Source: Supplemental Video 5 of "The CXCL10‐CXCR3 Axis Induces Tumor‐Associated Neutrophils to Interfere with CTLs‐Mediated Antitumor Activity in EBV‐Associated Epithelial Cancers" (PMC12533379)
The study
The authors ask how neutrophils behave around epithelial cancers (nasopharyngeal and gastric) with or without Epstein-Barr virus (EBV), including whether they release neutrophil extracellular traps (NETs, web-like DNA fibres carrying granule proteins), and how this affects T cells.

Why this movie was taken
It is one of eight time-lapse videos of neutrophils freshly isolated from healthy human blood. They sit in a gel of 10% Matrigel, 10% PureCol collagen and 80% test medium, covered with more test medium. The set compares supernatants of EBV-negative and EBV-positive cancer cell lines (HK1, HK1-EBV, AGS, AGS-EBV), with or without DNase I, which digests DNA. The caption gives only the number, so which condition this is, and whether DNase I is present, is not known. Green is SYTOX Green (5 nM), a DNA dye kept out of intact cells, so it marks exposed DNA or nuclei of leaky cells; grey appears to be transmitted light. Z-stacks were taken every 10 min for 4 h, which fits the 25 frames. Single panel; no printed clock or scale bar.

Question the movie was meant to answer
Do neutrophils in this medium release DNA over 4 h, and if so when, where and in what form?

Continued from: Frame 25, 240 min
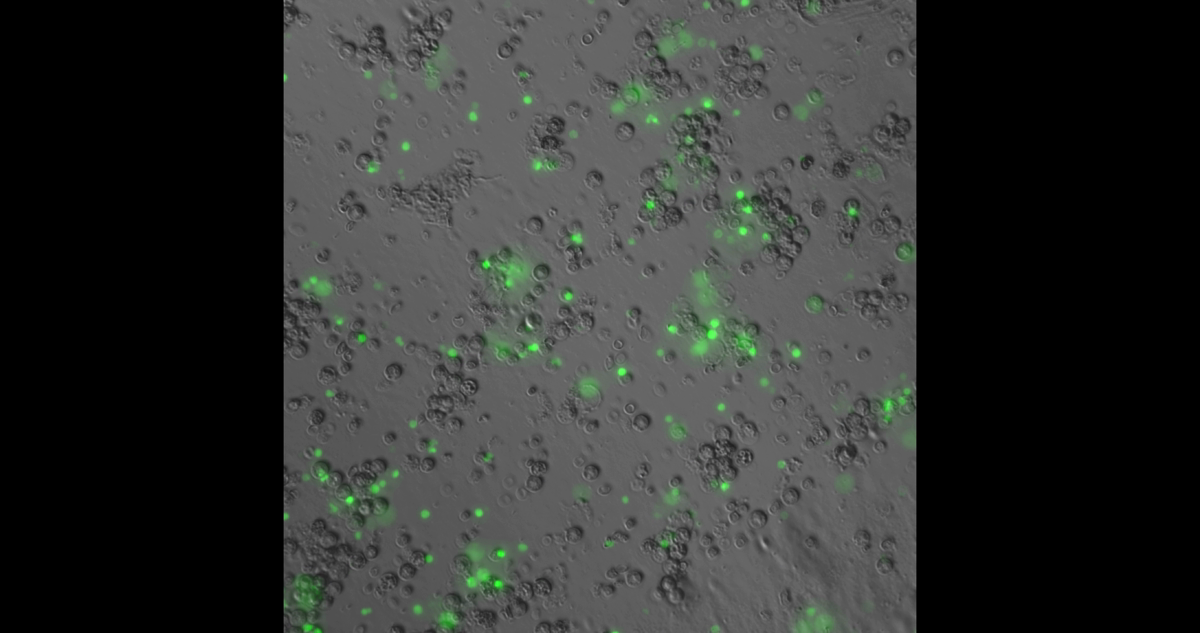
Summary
Human neutrophils in tumour-cell supernatant lost membrane integrity one by one over 4 h, while most stayed sealed and nearly stationary; three-quarters of the cells that could be tracked ended within about a fifth of a cell diameter of where they began. SYTOX stains DNA only once it is exposed, and compact stained bodies about doubled, from roughly 55 to 110. About half of the new ones brightened mainly within one 10-min step, as a failed membrane would give; the rest brightened gradually, through slow leakage or settling into focus. Some DNA was already exposed at 0 min, probably from isolation and embedding. Between 60 and 70 min DNA signal filled the gap in the large cluster as cells on its rim turned granular, then faded while the gap stayed open. Stained bodies then appeared across the gel, mostly compact and often about half a neutrophil wide, fitting condensed nuclei of late apoptotic or necrotic cells. Brief hazes appeared beside the granular aggregate at 110–120 min and around a lower clump at 120. Left of centre, haze flared at 220 min, and by 240 a round cell there had given way to granular material, suggesting lysis.

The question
The movie answers this partly. Neutrophils expose DNA throughout the 4 h, asynchronously, both in clumps and in open gel, fastest in the last 10 min. The usual form is a compact nucleus. Extracellular release is probable in the large cluster at 70–80 min and left of centre at 220–240 min, and possible at the two brief hazes. I resolved no SYTOX-positive strands; thin strands beside the aggregate and under the round cell left of centre show only in transmitted light, so they are probably gel fibres or cell remnants. NETs are neither shown nor excluded: this magnification could miss fine fibres, and 5 nM dye may stain thin DNA weakly. About half of the early haze patches keep at least half their signal, which does not exclude DNase, since protected or cell-enclosed DNA could survive it. In another study unstimulated neutrophils made few NETs over 3 h (about 4%, against 62% with PMA) and began to die spontaneously after that (PMC5423591), so scattered death needs no special stimulus. In Video 3 of this set diffuse SYTOX rises about tenfold, and in Video 4 it falls about fivefold while compact bodies about double; here there is no such rise. Their cells are far denser and their conditions unnamed, so the supernatant's effect cannot be judged.

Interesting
1. Exposed DNA clears at very different rates. The hazes by the aggregate and the lower clump mostly go within 10–30 min, the large cluster's gap haze fades over about 2 h, and other patches last all 4 h. Stained areas that persist lose only about 1% per frame, so uniform bleaching is unlikely. Loose DNA may disperse or be digested while DNA bound to cells or gel stays. The difference is clear, its cause uncertain. Test with matched wells with and without DNase I, and a bleaching control on fixed nuclei.

2. Swollen, thin-rimmed cells sit beside haze for hours, including one below the field's centre where the haze brightens at 100 min and one right of centre where it brightens by 240. They may be ghosts whose DNA has escaped or remains tethered. I have moderate confidence in the association, low in the mechanism. Test with a membrane dye, citrullinated histone and elastase staining, and confocal stacks.

3. Many stained bodies are small, smooth and round, and stay compact for tens of minutes. This suggests apoptosis with secondary membrane failure running alongside any NET release. I find this probable, but free nuclei or contaminating cells could look similar. Test with annexin V and caspase-3 reporters, comparing caspase and PAD4 inhibitors, and CD66b labelling.

